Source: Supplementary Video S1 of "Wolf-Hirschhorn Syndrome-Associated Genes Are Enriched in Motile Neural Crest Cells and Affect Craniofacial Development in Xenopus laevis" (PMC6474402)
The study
The authors use morpholinos (MO) to partially deplete single genes linked to this human syndrome (whsc1, whsc2, letm1, tacc3) in frog embryos, and examine craniofacial development and cranial neural crest cells.

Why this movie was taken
It belongs to the in vitro migration assay. Cranial neural crest was dissected from stage 17-18 embryos before delamination, plated on fibronectin-coated coverslips and left about 45 min to adhere. Left panel: control MO explant. Right panel: labelled Whsc2 MO; however, the text cites this video with the Whsc1 knockdown, so which gene was depleted is unsure. Phase contrast, 20x, tiled images, no fluorescent marker. Coloured lines are tracks of individual cells from automated tracking (TrackMate in Fiji); the colour code is not stated. One frame every 6 min, printed clock 0 to 174 min. Scale bar 100 µm.

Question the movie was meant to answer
Does depleting the gene change how individual neural crest cells move out of the explant, and how fast, compared with control?

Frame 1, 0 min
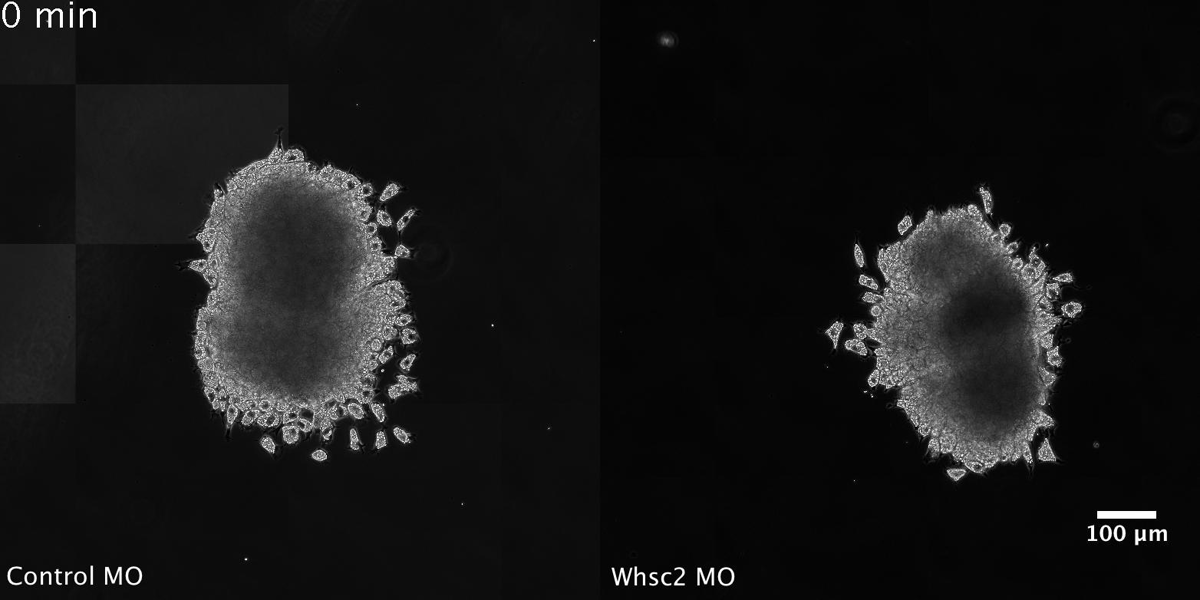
Each explant is a piece of cranial neural crest, the population that migrates into the pharyngeal arches and builds much of the face. The crest was removed before delamination, so its cells must undergo epithelial-to-mesenchymal transition in the dish. From other work in Xenopus, integrins grip the fibronectin, Rac-driven lamellipodia pull the cells forward, and contact inhibition of locomotion makes colliding cells retract and turn away, so rim cells polarise toward free space while mutual attraction (C3a) limits scattering. The knockdown asks whether this machinery needs the depleted gene: Whsc2 encodes NELF-A, which regulates transcriptional pausing, and Whsc1 a histone H3K36 methyltransferase. Either would probably act indirectly, through gene expression, and which was depleted is uncertain.

Both explants have attached and are just starting to disperse. Their cores remain thick, multilayered and optically dense, while rim cells have spread enough to be seen singly, packed with bright granules, probably yolk platelets that feed them. Control edge cells extend thin, dark protrusions outward, and over a dozen cells have already separated, mostly along one flank and the lower edge. The morphant has also released single cells, so depletion has not blocked adhesion or initial detachment. The morphant explant is smaller, and speed cannot yet be judged.

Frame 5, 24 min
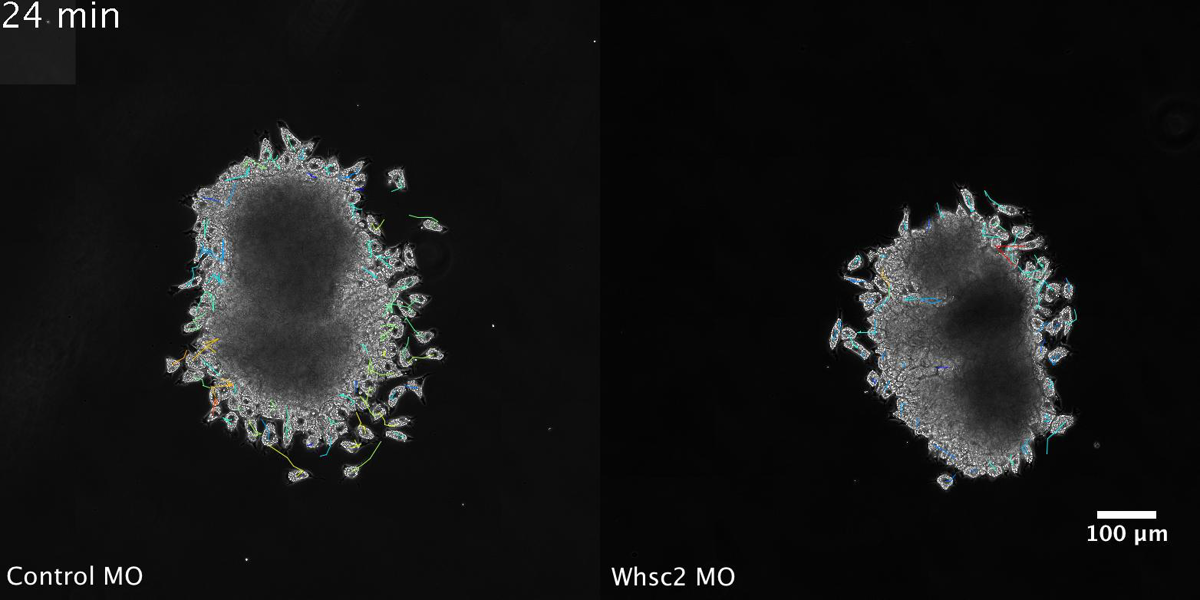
The neural crest in both explants is now converting attachment into locomotion, and so far the control cells travel farther. Around the control, rim cells have loosened into a scalloped fringe of spiky, outward-pointing cells. New cells also emerge along the flank that was nearly bare, which fits leaders polarising toward free space. The fastest control singles below the explant cover roughly 70 µm in 24 min, about 3 µm/min, though one of them also moves sideways, so speed and outward persistence are separate properties.

The morphant cells are clearly motile: one at the upper edge and one at the lower flank move some 50 µm, but largely along the rim rather than away from it. Several cells that were already free elongate and reshape with little net displacement. Depletion may therefore weaken directed dispersal more than protrusion, but 24 min is too short to be sure. The straight tracks inside the dense cores are probably linking errors, since individual cells there cannot be resolved.

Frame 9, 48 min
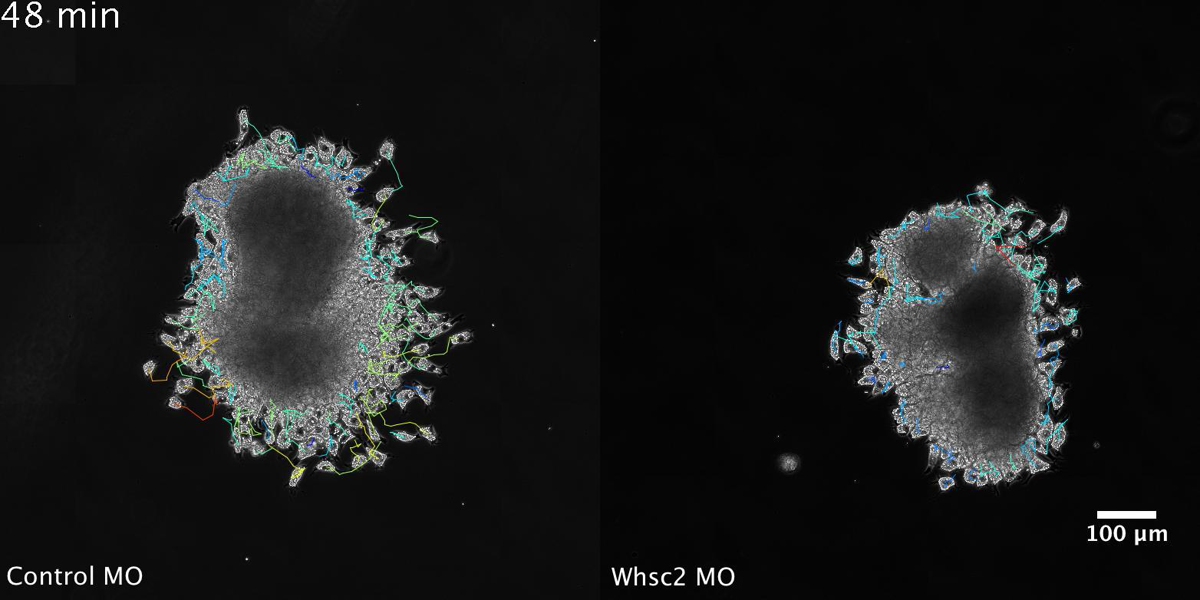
The control crest now disperses mainly by recruitment: more rim cells loosen and move out behind the first leaders, so the fringe along its right flank and lower edge is several cells deep. Cells at the lower left and upper right travel about 40-65 µm in 24 min, roughly 2-2.5 µm/min. The early leaders do not keep their pace, since one below the explant ends almost where it began and another slides sideways. An outlying cell on the right flank turns back toward the explant and by 36 min touches a second cell coming out of the fringe. By 48 min the pair is parting: one cell stretches back toward the rim while the other points its front outward. The return fits mutual attraction and the parting fits contact inhibition of locomotion, though one encounter proves neither.

The morphant cells keep reshaping and sending out protrusions, yet its outline has barely grown. Most detached cells stay within one or two cell lengths of the rim, and a pair on the left shifts only about 30 µm along it. This strengthens the case that depletion impairs net travel more than protrusion, probably through weaker traction or unstable polarity, though a smaller explant may also supply less crowding pressure.

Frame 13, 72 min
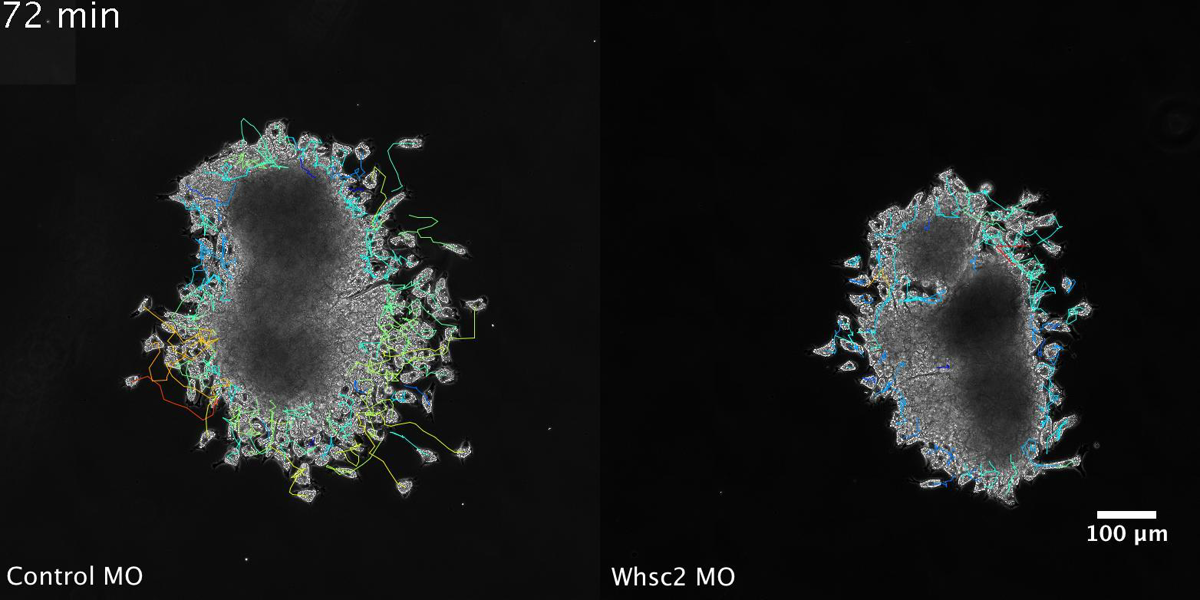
The control crest sustains escape through persistent leaders. Two cells below its right flank travel outward on nearly straight paths, about 60-70 µm in 24 min (2.5-3 µm/min), and one on the lower left covers about 80 µm. Clearing their neighbours probably lets them hold a stable front. The right-flank pair that had touched now separates fully: one cell moves some 50 µm outward and the other stays at the rim, as contact inhibition predicts. Others lose direction: the farthest right-flank cell advances, then turns along the rim, and the leader at the top falls back into the fringe.

A radial cleft opens in the control sheet at about 60-66 min, at the waist between its two lobes. A slit lay there at 0 min and had closed by about 30 min, so the cleft is an old seam reopening, probably under outward traction, rather than a new tear. The morphant likewise opens a gap along the seam between its lobes, so its cells can probably pull as well.

Morphant cells elongate outward, and the fringe now advances roughly 20 µm on several sides. Yet its more mobile free cells gain only about 30-40 µm, many much less. This favours slowed migration over failed detachment.

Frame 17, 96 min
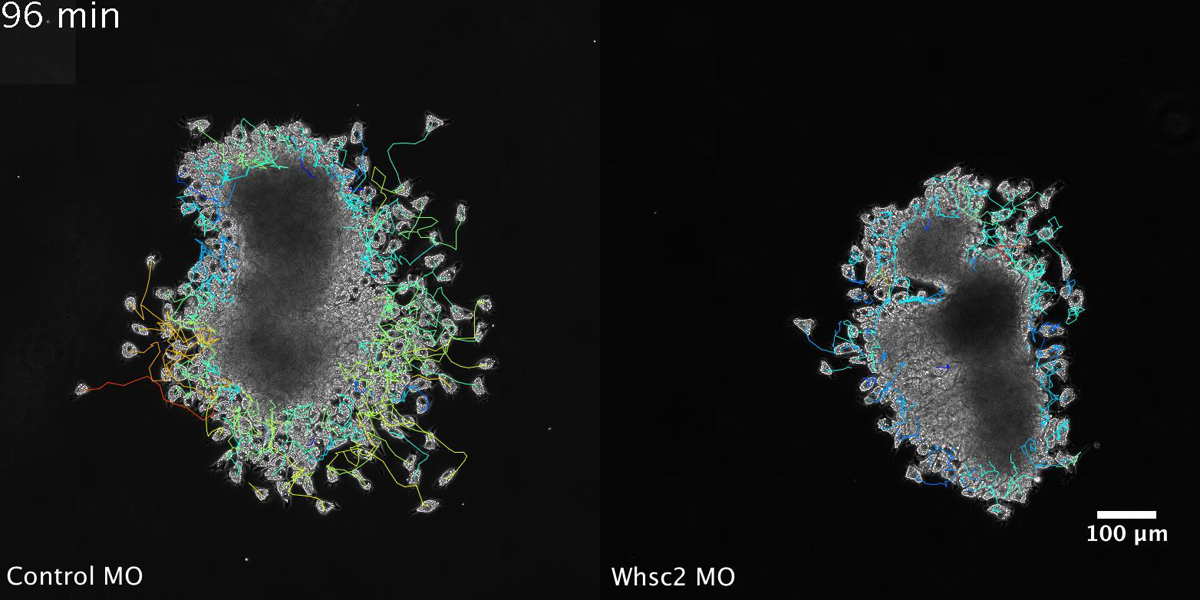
The control crest now spreads in two ways: leaders escape, while the sheet behind them thins. The leftmost leader holds a nearly straight course for about 85 µm (roughly 3.5 µm/min), so its front-rear polarity holds throughout this run. The upper-right leader gains about 50 µm, mostly early, then slows, and one at the lower right turns along the rim. A left-flank cell travels nearly 80 µm, but parallel to the rim, so speed alone does not produce escape. Behind them, more rim cells flatten until their nuclei show as dark discs among the granules, and the dense core narrows as cells probably feed outward.

The radial cleft shrinks to small holes by 96 min, probably because spreading neighbours fill in along the seam.

The morphant's gap between lobes instead stays open, still bridged at its outer end by flank cells. One left-flank cell escapes about 55 µm (over 2 µm/min), so some depleted cells can migrate efficiently. Most others shuffle near the rim, and an elongated lower-right cell shortens with little outward gain. Depletion thus seems to reduce how often cells sustain directed travel, rather than abolish the capacity.

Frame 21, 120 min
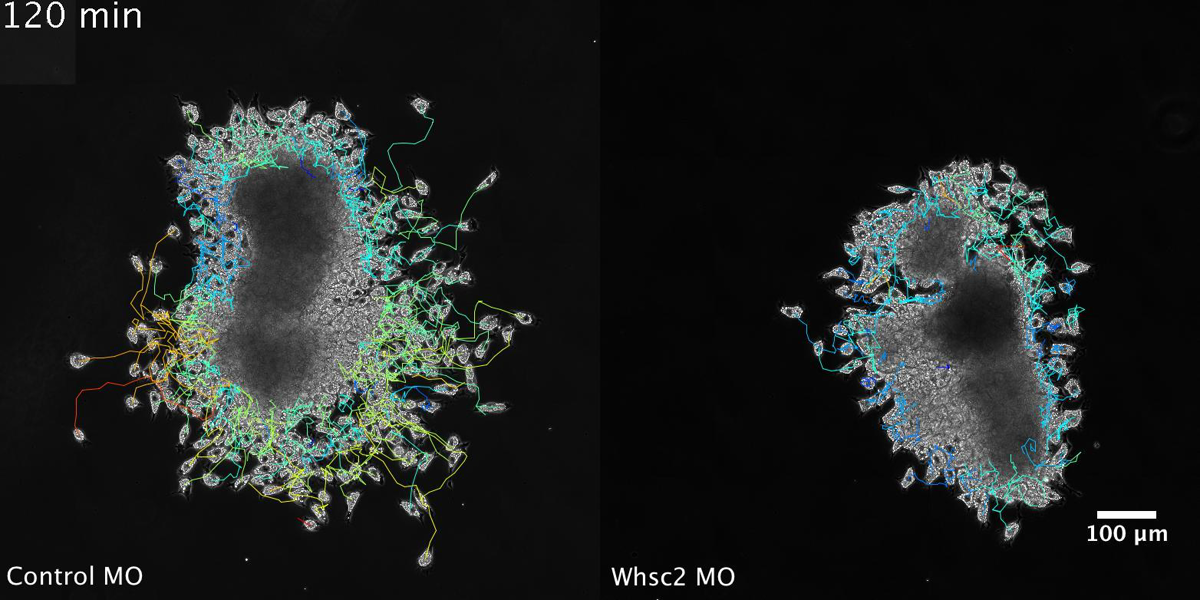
The control crest keeps its speed as the cells separate, but its leaders no longer share one direction. The lower-right leader continues outward for about 85 µm (3.5 µm/min), and a second left-flank cell moves out about 80 µm. The leftmost leader, in contrast, turns almost at right angles and travels 75 µm parallel to the rim without visibly touching another cell. A free cell can evidently keep crawling while its front reorients, probably because contact no longer biases Rac outward.

Behind the leaders, holes open and persist between cells of the lower fringe from about 108 min. Junctions there probably yield as neighbours pull in different directions.

The morphant also loosens. The cells bridging the outer end of its inter-lobe gap part, so by about 114-120 min the gap opens to the outside, and gaps widen around its upper right. Its upper rim advances roughly 20 µm. The earlier left-flank escapee gains only about 30 µm, however, and the lowest cell about 40 µm. Depleted cells detach and their sheet can part, but sustained fast travel remains rare, further favouring a motility defect.

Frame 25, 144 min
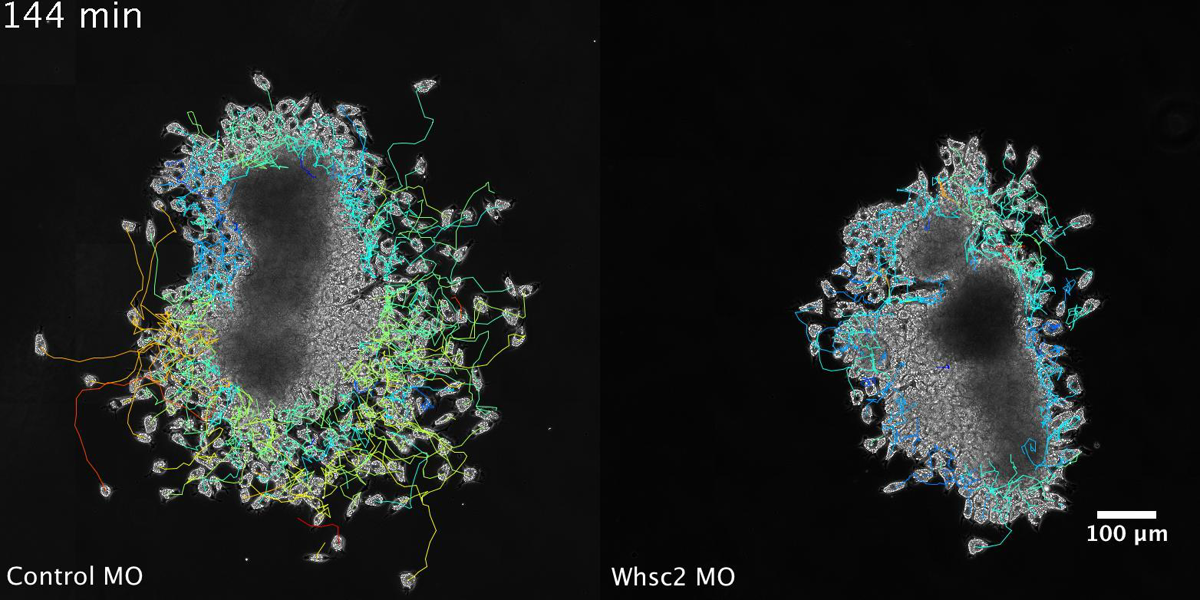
The control crest keeps releasing cells, but its outermost cells now steer independently. The left leader holds an outward course for about 70 µm (3 µm/min). The one that had turned covers about 100 µm (over 4 µm/min), curving around the rim, so it has repolarised rather than lost polarity. The right front barely advances while its fringe fills in, perhaps because mutual attraction offsets dispersal.

The cleft along the seam between the lobes reopens from about 132 min into a longer slit, which suggests that this boundary adheres weakly. Holes in the lower fringe widen until about 132 min, then shrink as cells move in. Below the fringe, a cell coming out of it touches a lone cell by 126 min. They stay in contact at 132 min and have parted by 138 min, which fits contact inhibition, and no division is needed to explain the pair.

The morphant's upper rim advances about 35 µm, and its lowest cell travels about 60 µm, mostly along the rim. Its left-flank escapee turns back about 35 µm. Depleted cells can thus approach control speed occasionally, but their runs seldom carry them outward. Control leaders turn too, so the slower average movement is the firmer difference.

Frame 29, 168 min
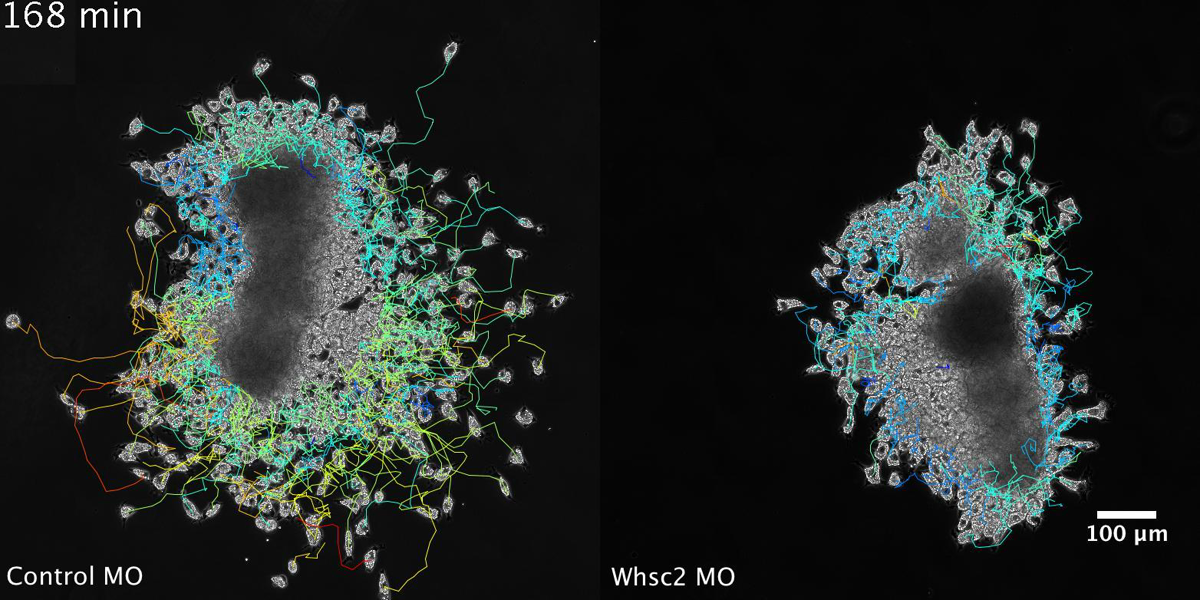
The control crest keeps expanding, though its free cells now trade escape against regrouping. The upper-right leader resumes a fairly straight outward run of about 75 µm (3 µm/min), the left leader gains about 60 µm, and the right front, which had stalled, advances some 50-60 µm. The cell that had curved around the rim instead rejoins the lower-left fringe by about 156 min. Three left-flank cells come together by about 156 min and are still touching at 168 min, so contact does not always drive cells apart at once. Both fit mutual attraction, which in other work draws single cells within about 300 µm back to a cluster (PMC3272547), although random turning could also reunite cells.

The cleft along the lobe seam narrows and widens within single 6 min steps, then gapes as a broad hole at 168 min, when a second hole also opens in the sheet below it. Fluctuating tension across a weakly joined seam is likely, with the thinning sheet now beginning to yield elsewhere.

The morphant's upper rim gains about 30 µm and one upper-right cell about 45 µm outward, but its lowest cell returns to the rim and its leftmost gains only about 35 µm. Depleted cells elongate and detach, yet remain close to the explant. This supports slower dispersal, within the limits of one smaller explant.

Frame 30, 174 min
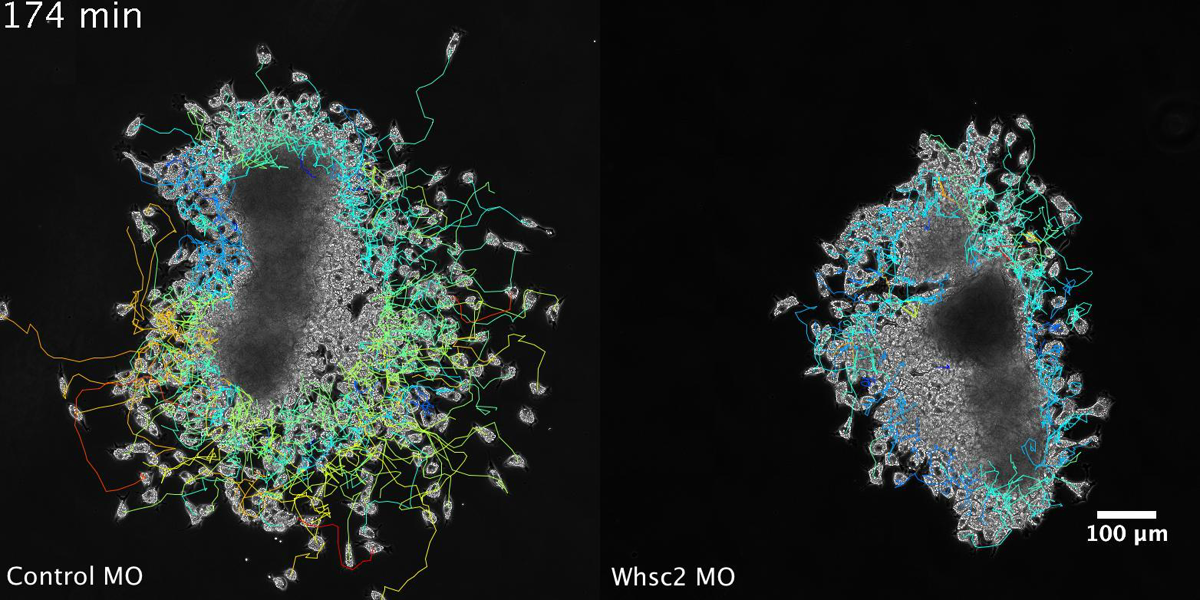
The control crest ends the movie still dispersing and regrouping at once. Its left leader covers about 20 µm in 6 min (over 3 µm/min) and reaches the edge of the field, whereas the upper-right leader adds barely 10 µm. Below the explant, two neighbouring cells come close together, and a detached pair is taken up into a compact cluster, by mutual attraction or chance. On the left, two free cells that were touching at 168 min have parted and point their protrusions in opposite directions, as contact inhibition predicts. The hole along the lobe seam becomes rounder, and the second hole in the sheet below enlarges, so the thinned sheet keeps yielding.

The morphant cells barely shift, including the leftmost escapee. Its farthest cell lies only about 60 µm beyond the fringe, against nearly 200 µm for the control leaders. Across the movie, depletion spares attachment, protrusion and detachment, but isolated depleted cells crawl at a median of about 1.8 µm/min against 2.8 µm/min in the control. Their paths are perhaps slightly less straight, on few cells. One smaller explant cannot separate intrinsic motility from crowding, nor can it reveal the molecular cause, and the depleted gene remains uncertain.

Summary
Cranial neural crest disperses by gripping fibronectin, polarising rim cells toward free space and loosening cell-cell contacts. In other work, contact inhibition of locomotion drives cells apart (PMC4552721) and C3a attraction draws them together (PMC3272547). At 0 min both explants are attached and already have detached cells. By 48 min the control has a fringe several cells deep. From 72 min persistent leaders escape at about 2.5-4 µm/min, while the sheet behind them flattens and the thick core narrows. Three control pairs touch and then part (36-54, 126-138 and 168-174 min), as contact inhibition predicts. From 96 to 144 min some leaders turn without visible contact, and by 168 min others rejoin the fringe or cluster, which fits mutual attraction but also random turning. The control, free cells included, widens from roughly 400 to over 900 µm.

Morphant cells protrude, detach and loosen, and the upper rim advances some 90 µm after 96 min. Few runs are fast or sustained, however. The morphant widens only from about 430 to 590 µm and lengthens from about 510 to 740 µm, and much of its core stays thick. The area enclosed by its outermost cells roughly doubles, while the control's grows nearly fourfold even though leaders reach the edge of the field.

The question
The movie answers partly. Depleted cells still leave the explant, but they travel more slowly and end closer to it. Isolated cells move at a median of about 2.8 µm/min in the control and 1.8 µm/min in the morphant, and gain about 54 against 30 µm in 24 min. Paths are only slightly less straight in the morphant, so lower speed is the firmer difference. The farthest morphant cell ends about 60 µm beyond the fringe, against nearly 200 µm for control leaders. Occasional morphant runs above 2 µm/min (72-96 min) show that motility is reduced, not abolished.

One smaller, differently shaped explant per condition cannot exclude weaker crowding. The speeds come only from cells standing clear of the explant, far fewer in the morphant. Some core tracks look wrong, and the depleted gene is uncertain.

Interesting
First, a control leader turns almost at right angles, curves around the rim (96-144 min) without visible contact, and rejoins the fringe by 156 min. Free cells may repolarise spontaneously or follow C3a, which in other work attracts single cells within about 300 µm of a cluster (PMC3272547). The turn is clear but its cause is not. Block C3a signalling, or image Rac activity in isolated cells.

Second, both explants open along the seams between their lobes. The control's slit is present at 0 min, closes by about 30 min, reopens at 60-66 min and then fluctuates, gaping widely by 168 min. The morphant's gap opens outward by 114-120 min and persists in part. The lobes were probably only loosely joined at dissection, and traction then pulls the seam open. I am confident of the gaps, less of the tension. Combine laser cuts with labelled cadherin and traction microscopy.

Third, dispersal is uneven around each explant. The control's concave upper-left flank lags behind its lower fringe, and the morphant advances at its upper and lower ends far more than along the flank beside its dense core (96-174 min). Crest-stream identity or local thickness could explain this. The pattern is fairly clear, the cause a guess. Mark the explants' original orientation, or plate matched small pieces.

